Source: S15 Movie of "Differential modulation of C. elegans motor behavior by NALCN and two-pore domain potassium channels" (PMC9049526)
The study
The authors use genetics and behavioural tests in C. elegans to ask how two-pore domain potassium channels (K2Ps, called TWK in worms), which let potassium leak out of cells, and the NALCN channel, which lets sodium and other cations in, affect body posture and locomotion. They make mutants of single channel genes and combine them.

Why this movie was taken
It belongs to a set comparing double mutants. The genotype is twk-40(lf); unc-58(lf), meaning loss of function in two K2P genes. It is labelled "Forward"; in the paper forward movement is tested by gently touching the tail of a young adult with a worm pick, and a companion movie covers backward movement. Single-panel view, with no fluorescent marker described for this movie; worms were tested on agar plates with a thin bacterial lawn. Whether the touch itself is in the clip is not stated. No clock or scale bar is given.

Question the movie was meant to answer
What are the body posture and forward locomotion of worms lacking both channels?

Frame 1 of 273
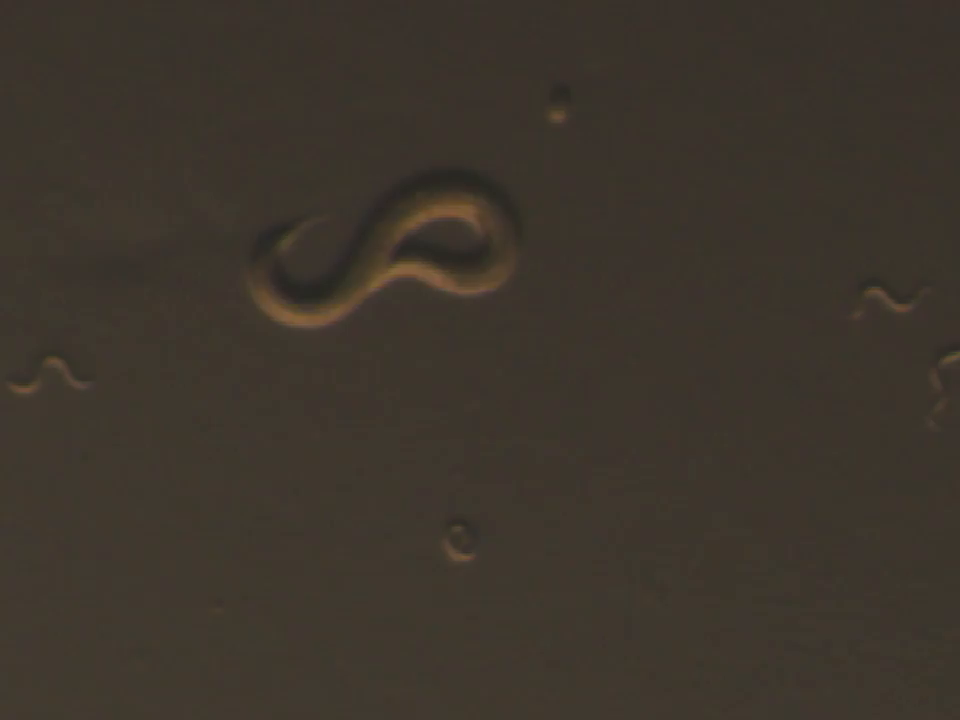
An adult worm lies on the agar in deep curves, its thin, pointed tail hooked back at one end and the other end, probably the head, folded against the midbody to close a loop. Body-wall muscles along one side must be shorter than those opposite at each bend, so bending is strong here, and the sides alternate along the body. Normally cholinergic motor neurons contract one side while GABAergic neurons relax the other. In other work, B-type motor neurons and the AVB interneurons drive forward crawling by sending bends from head to tail, and tail touch engages this circuit through the PLM and PVC neurons.

Excitability depends on resting leak: K2P channels usually let potassium out and hold cells quiet, while NALCN lets cations in. Losing TWK-40 should probably depolarise the cells that use it and deepen bends; the effect of losing UNC-58 is harder to predict, since this channel may not act as a simple potassium leak. The movie asks how the double mutant holds itself and moves forward.

The tight loop fits exaggerated bending, but a normal worm can coil during a turn, so one frame cannot decide. Among the nearby small larvae, perhaps its progeny, the nearest is itself tightly coiled while the others show shallower waves. No pick is visible, and direction is not yet known.

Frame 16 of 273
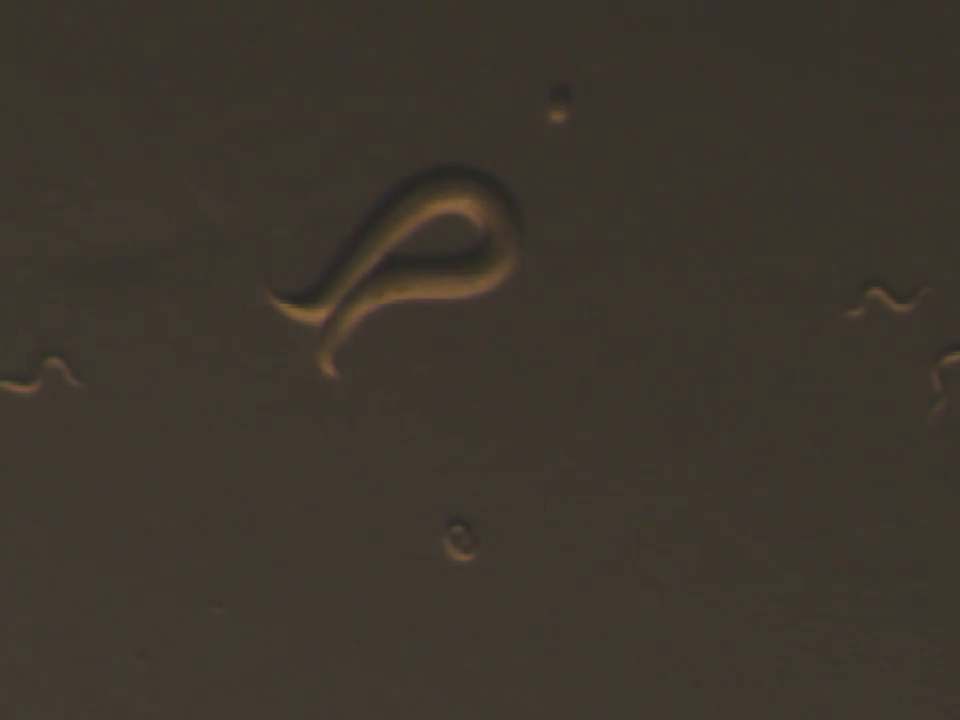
The worm is crawling forward: its head slides along its own flank and emerges beyond it, while the tail is drawn along the path the body already laid down, an advance of roughly a fifth of a body length. The stillness of the first few frames comes from repeated frames, so it is not a pause by the worm. The large midbody bend stays almost fixed on the agar as the body passes through it, so each body segment takes up that curvature in turn, and the bend travels tailward relative to the body. This identifies the leading end as the head, and it leaves the loop with a fresh flexure at its tip.

B-type motor neurons are probably passing the bend backward, with muscle on one side contracting as the opposite side relaxes. Losing both channels therefore has not abolished forward propulsion here, though the bend remains very deep. Whether that depth is the mutant posture or part of a turn needs further cycles; no touch is visible.

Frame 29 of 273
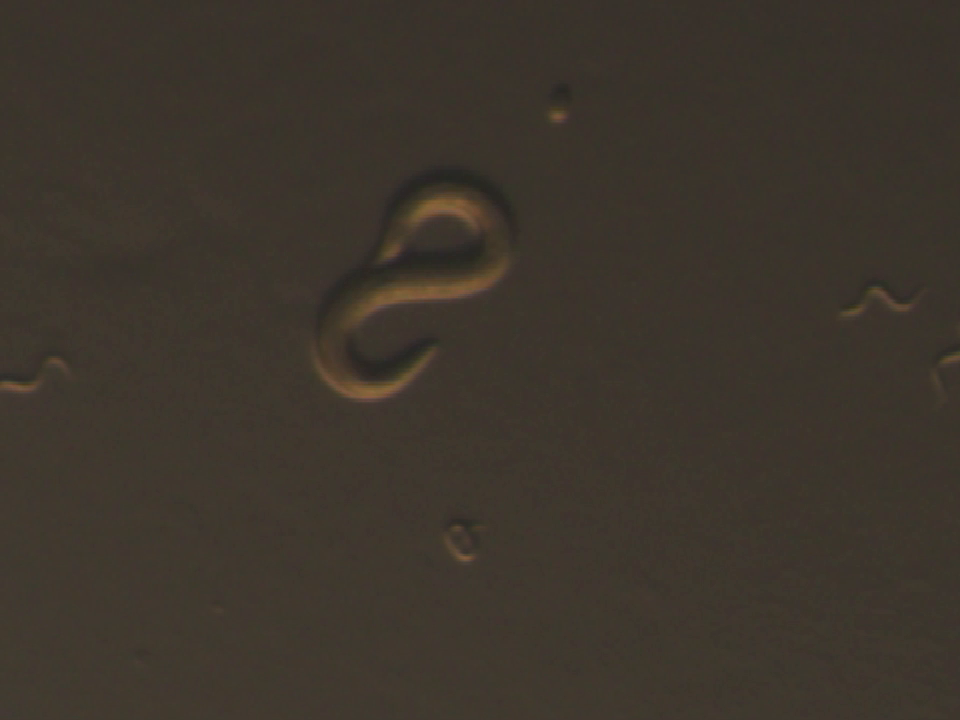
The double mutant keeps crawling forward without a visible pause, advancing by about a quarter of its length while it builds a second deep bend behind the head. The head flexure deepens into a hook that now points back toward the midbody. Meanwhile the tail is drawn in along the older bend until its tip meets or slips beneath the midbody, where it can no longer be followed.

The new bend curves opposite to the midbody one, so muscles on both sides are shortening strongly in turn. This weakens the turn explanation: in other work, an omega turn is mainly one ventral coil, whereas this is a tightly folded S. In wild-type worms, B-type motor neurons sense bending ahead of them and pass it tailward. That relay probably still works here, with larger bends perhaps reflecting more excitable motor neurons or muscle. The folding makes travel inefficient, since much of the body's sliding goes around loops. More cycles are needed to confirm the posture.

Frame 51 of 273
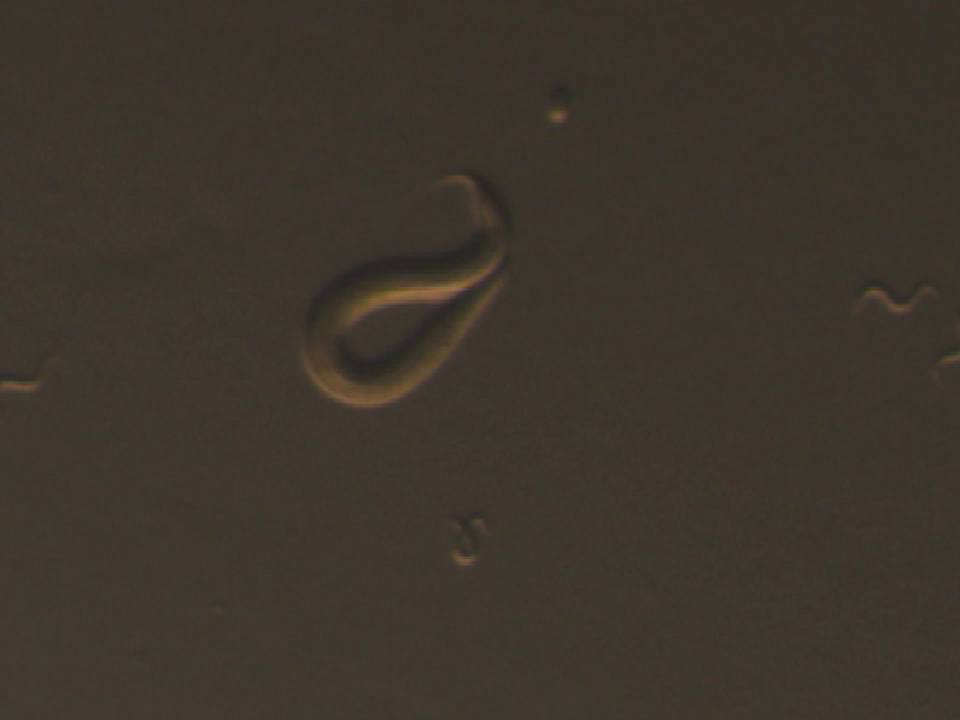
The double mutant keeps crawling forward, advancing by roughly a fifth of its length, but more slowly than in the last interval. The bend that was at midbody now occupies only the tail region, while the newer bend stays nearly fixed on the agar and has become the midbody bend. Bends are therefore still being relayed from head to tail. The tail tip, previously touching the flank, pulls free, and its thin whip confirms which end is the tail.

The head hook opens, and the head runs into the worm's own body, then slides along its flank toward the tail, closing a teardrop loop. Contact probably steers it, though active head bending could contribute. The single deep bend now looks more like an omega turn, so my earlier argument against a turn is weaker. Still, two successive strong bends fit exaggerated motor output. The fairly straight anterior body has not yet formed a strong opposing bend.

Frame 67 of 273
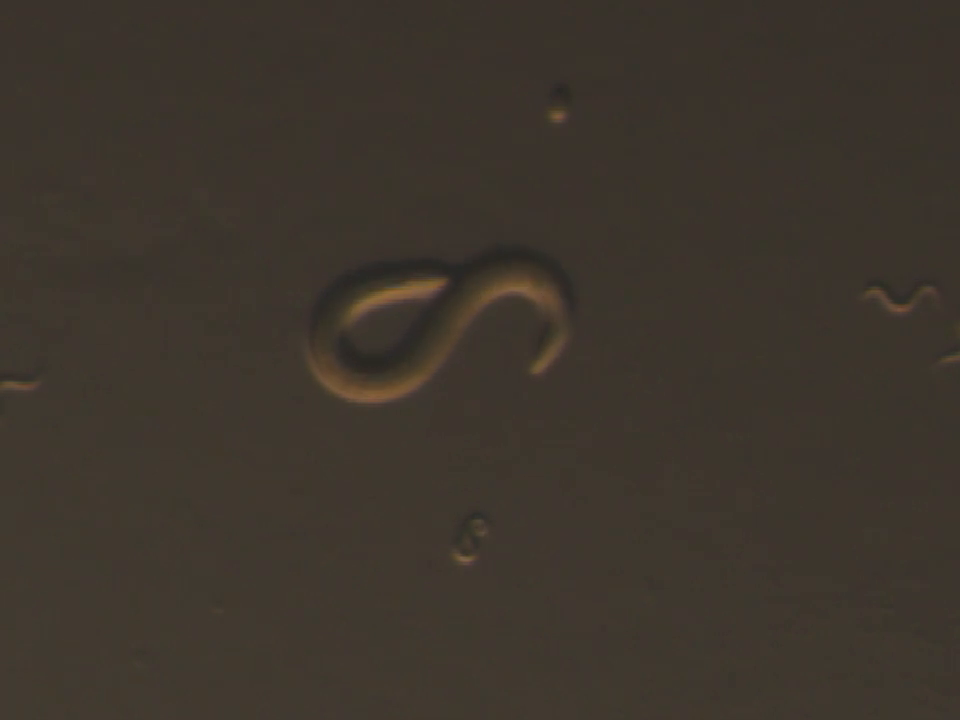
The double mutant is still crawling forward, advancing by roughly a quarter of its length with no visible pause, and it now makes the opposing anterior bend that was missing. The head passes the tail region and curves steadily to the other side, ending as a hook that points back toward the midbody. The midbody bend stays almost fixed on the agar while the body slides through it, and the tail is drawn in until its tip is lost against the crossing anterior body.

Counting the bend now leaving the tail, three deep bends have formed with alternating direction. This restores the argument against a single omega turn and favours exaggerated undulation. The head circuit and B-type motor neurons are probably still switching sides and relaying bends in order, so the bends are large but not disordered; whether their rhythm is normal cannot be judged without comparison worms. Overexcitable motor neurons could cause the depth, but so could changed muscle or sensory feedback; posture alone cannot separate them.

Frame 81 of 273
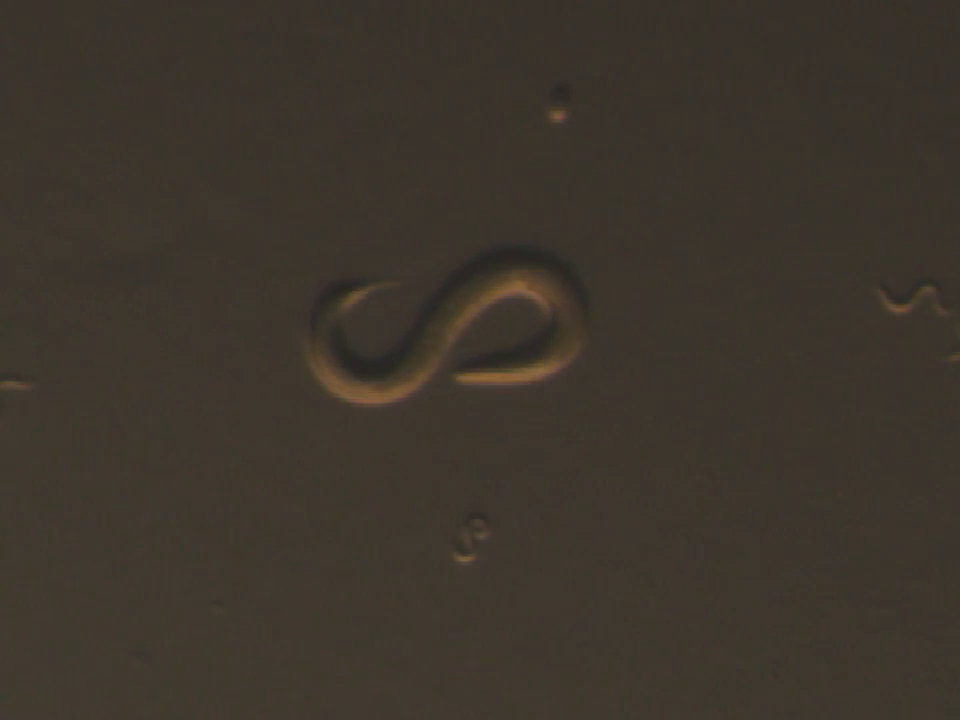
The double mutant continues forward by roughly a sixth of its length, deepening the new anterior bend until the head almost meets the midbody flank. The head extends, flexes briefly at its tip and straightens, then swings steadily inward. This swing comes before any contact with the flank, so head and neck muscles probably produce it actively; contact need not cause the folding, although it may still have steered the earlier slide.

The older bend stays fixed on the agar and now shapes the posterior body, while the tail tip slides free of the crossing. The posture nearly mirrors that of about frame 35, just before the previous loop closed: the head is folding toward the flank from the opposite side, some 45 frames later, probably half a cycle. Head-to-tail relay and side switching therefore persist, with similarly strong bends to both sides, but the animal gains little net distance.

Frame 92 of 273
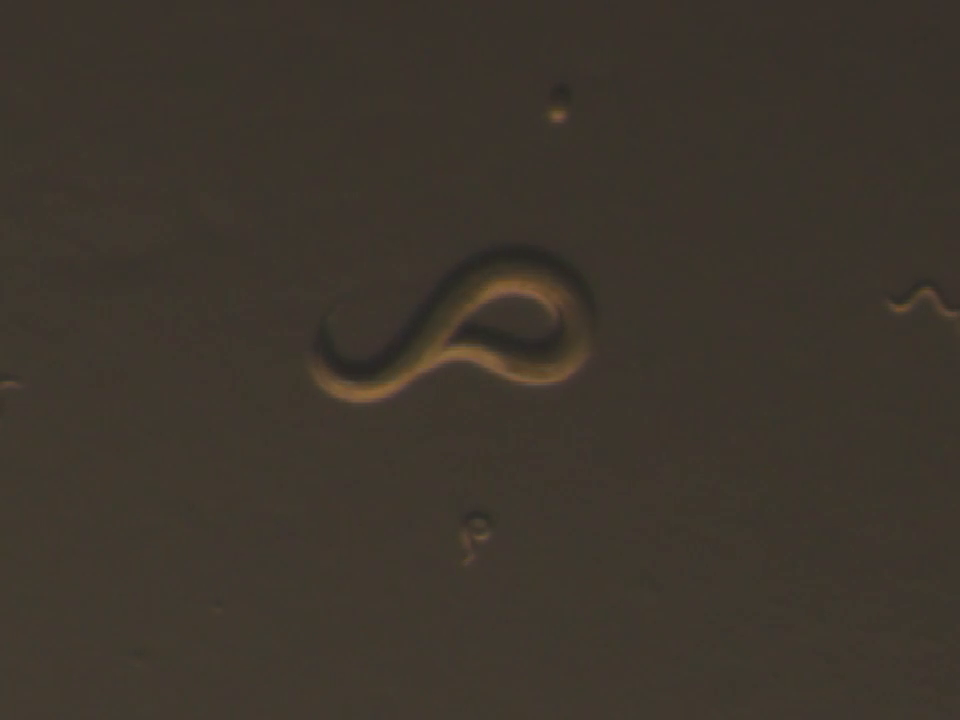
The double mutant closes its loop and starts reversing the curvature behind its head, while still moving forward by roughly a tenth of its length. The inward swing soon brings the head tip against the midbody flank, where the front end is lost against the body. The neck then bows the other way, until it lies nearly parallel to the flank and the head appears to point toward the tail.

This repeats the frame 51 contact on the opposite side. Because the neck bends only after contact, pushing against the flank may passively bend it, but the head circuit could also be starting its next switch of muscle activity. In other work, touch to the head or anterior body can trigger backing, yet no reversal follows here. The tail continues to be drawn into the posterior bend, so forward drive persists even though bends deep enough to cause self-collision obstruct progress.

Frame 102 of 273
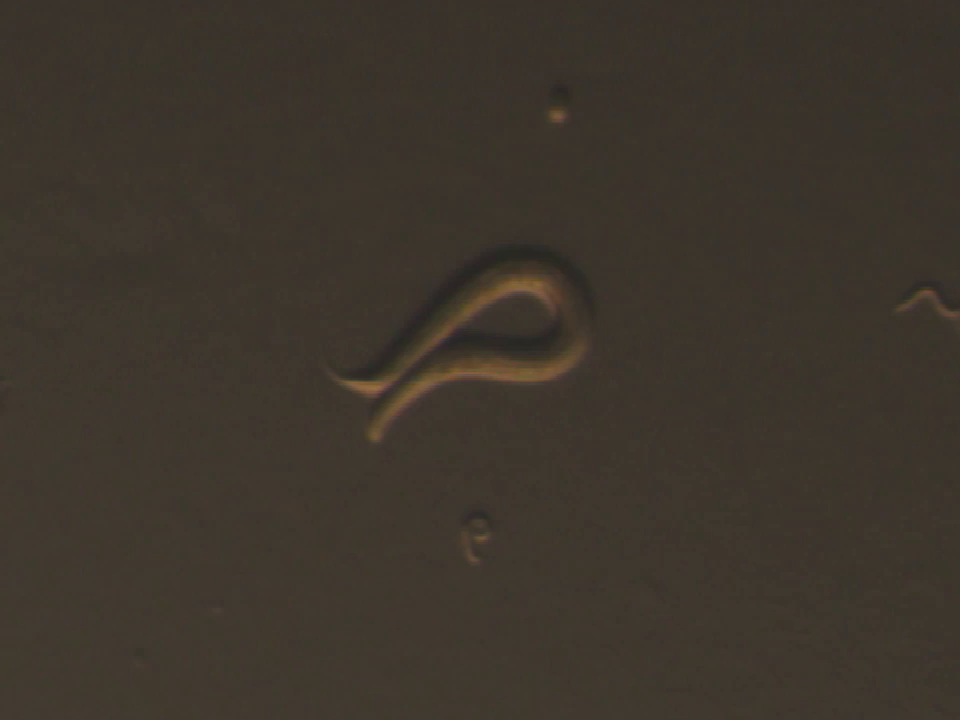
The double mutant frees itself from its loop by continuing forward, advancing by roughly a sixth of its length with no reversal. The head slides along its own flank toward the tail, confirming the direction suspected in the last note, then emerges beside the tail and curves away from it. The large bend stays almost fixed on the agar as the body passes through it, and the tail is drawn in while its old hook flattens.

The new head flexure opposes the large bend. Because it keeps growing after the tip leaves the flank, contact alone is unlikely to explain it; the head circuit has probably switched the side of stronger muscle contraction, although the flank may have guided the start of the turn. This repeats, on the opposite side, the escape seen between frames 51 and 67. Deep folding is therefore recurrent rather than a locked coil: side switching and forward drive persist, but the animal must slide around itself to make progress.

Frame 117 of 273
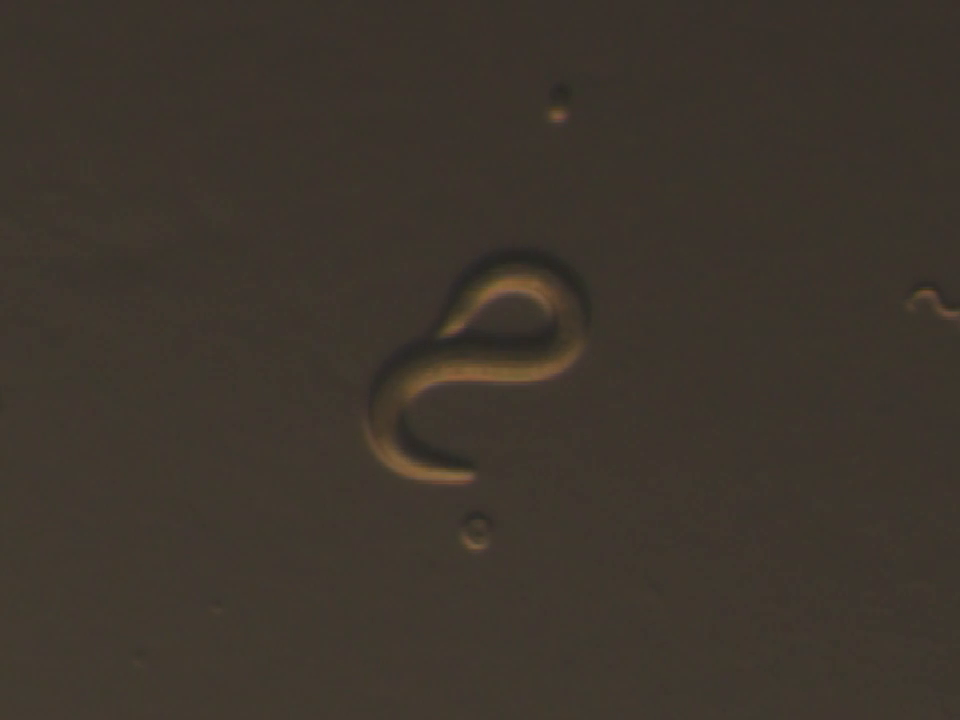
The double mutant completes another switch of bending side, building a fourth deep bend behind the head while crawling forward by about a fifth of its length. Flexion starts at the head tip as a small hook, then becomes a broad arc. The body feeds through this arc while its outer edge stays nearly fixed on the agar, so the curvature passes from head to neck, as expected if B-type motor neurons hand each bend tailward. The older loop now shapes the posterior half, and the tail is drawn in until its tip is hidden where it meets the anterior body.

This is roughly the mirror image of frame 67, so strong bending recurs on both sides and is unlikely to reflect a one-sided bias. The head is free of the flank throughout, which supports active muscle contraction rather than passive steering. The nearby larva closes from a hook into a ring; if it is progeny, it may share the tendency to coil, but its genotype is unknown.

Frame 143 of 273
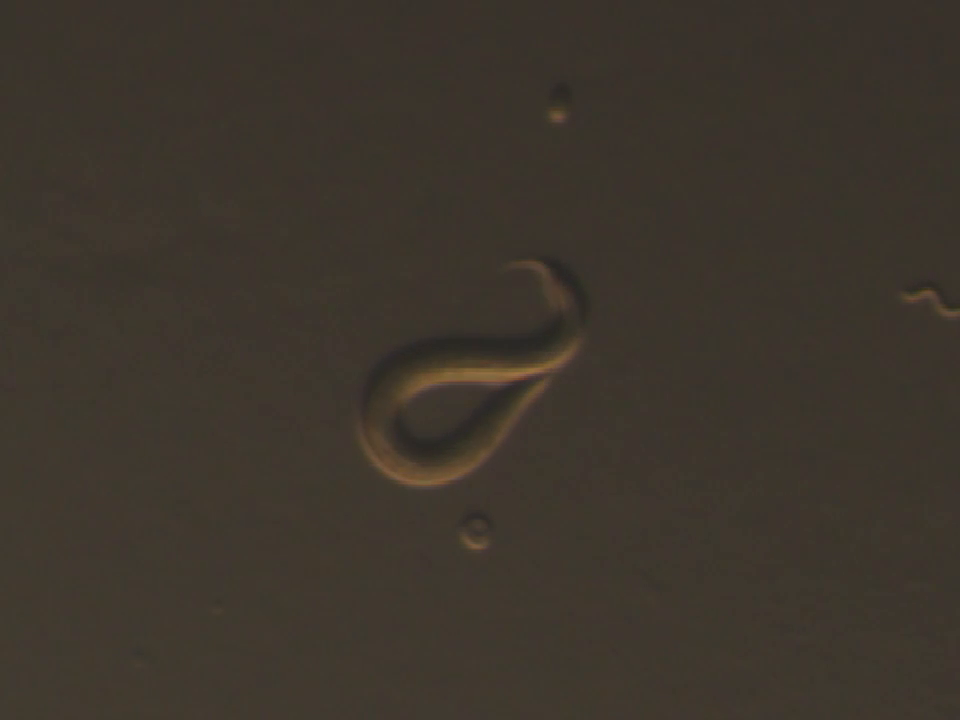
The double mutant completes a full bending cycle, returning to roughly the posture of frame 51: a teardrop loop on the same side, with the older bend now confined to the tail. It crawls forward by about a fifth of its length, at a slower average pace than over the last interval. The head swings inward through open agar before touching the midbody, so head and neck muscles probably drive the folding. Only after contact does the neck bow the other way and the head begin to run along the flank, so contact could again be redirecting it.

The large bend stays nearly fixed on the agar as the body feeds through it, and the thin tail slips free of the crossing. The tail keeps sliding at about one hundredth of a body length per frame before and after the head touches, and in the earlier closure on this side it sped up after contact. Self-contact is therefore unlikely to be what slows travel; weaker forward drive during deep head folding is one possible cause. The return to the same side after about ninety frames shows that exaggerated bends are still generated and relayed in repeating order.

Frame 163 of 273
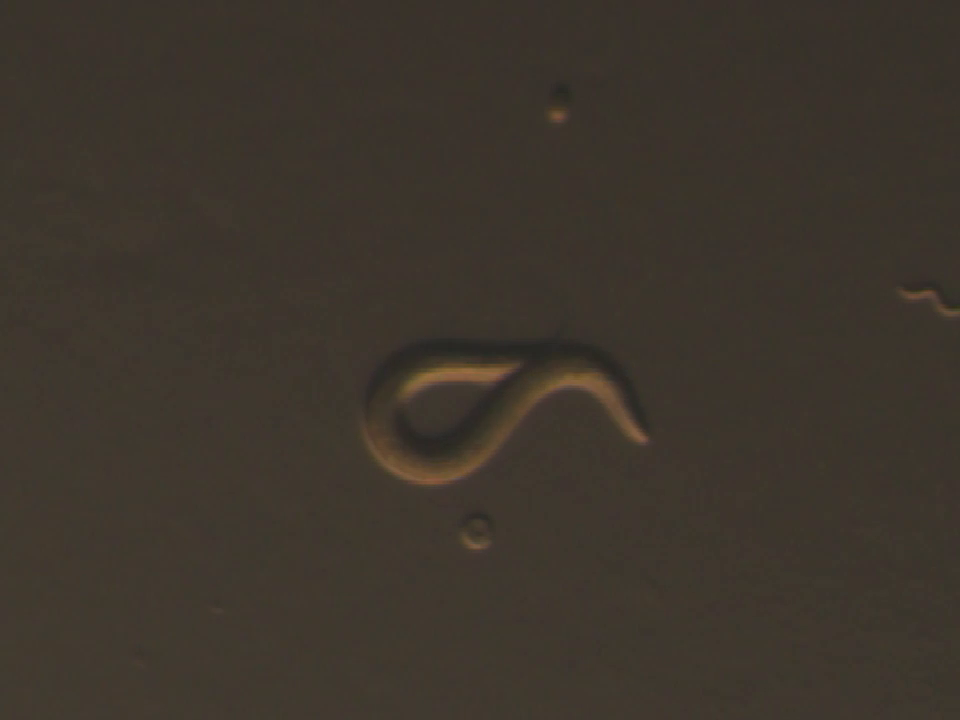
The double mutant breaks out of its loop again by forward crawling rather than reversal, and it does so without a stall. The head creeps along its flank at first, then slides past the tail region and emerges faster, while the tail is drawn on steadily throughout; the worm advances by about a fifth of its length. Folding against its own body therefore does not stop this animal, which suggests that forward drive is strong enough to slide it past the contact.

Once free, the head curves away from the tail, opposite to the large loop. The crest of this new bend stays nearly fixed on the agar while the head extends past it and the neck feeds in, so the bend is already passing tailward, probably through the B-type motor neuron relay. Its growth in open agar points to active muscle contraction. The tail is drawn in until its tip is hidden at the crossing. This repeats the frame 51 to 67 escape on the same side, so the exaggerated cycle is reproducible.

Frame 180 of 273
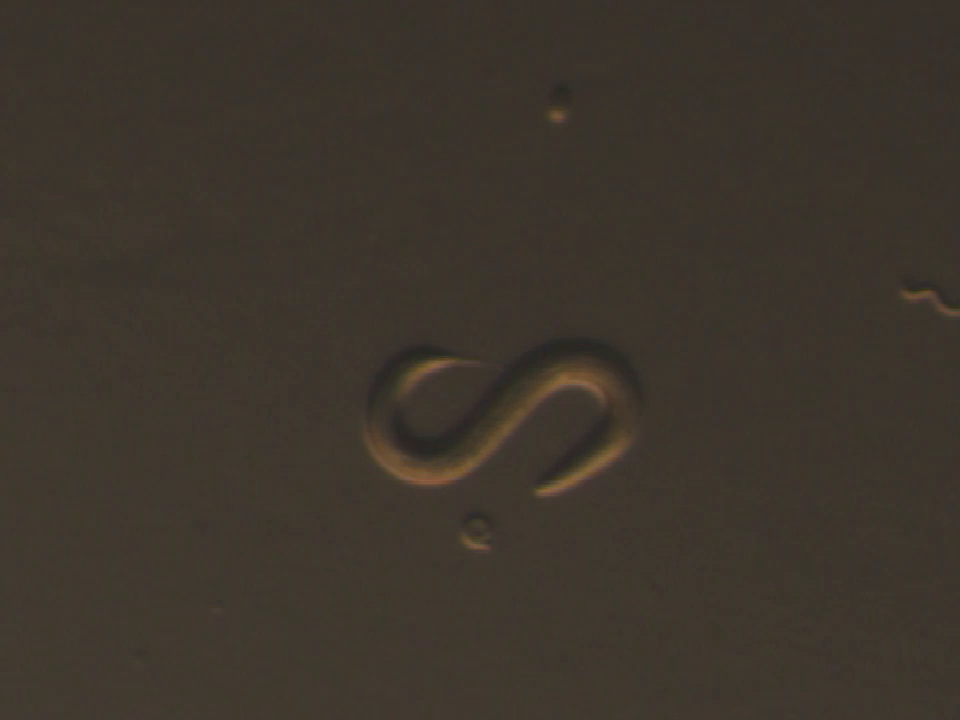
The double mutant deepens its anterior bend while crawling forward by roughly a sixth of its length, repeating the stage reached after frame 67 on the same side. The head sweeps inward continuously through open agar, forming a sharp flexure just behind it; late in the sweep the tip briefly flexes outward and the swing slows a little, then the whole head turns in again. With nothing to push against, head and neck muscles must be actively shortening on the inner side.

In other work, head motor neurons such as SMD and RMD bend the head and can produce head movements on top of the slower body wave. The brief tip flexion may reflect that layering, added here to an already deep bend. The crest stays nearly fixed as the neck feeds in, while the older loop passes into the posterior body and the tail tip slips free of the crossing. Bend order therefore remains intact.

The neighbouring larva begins to open its ring, so its coil is not locked either.

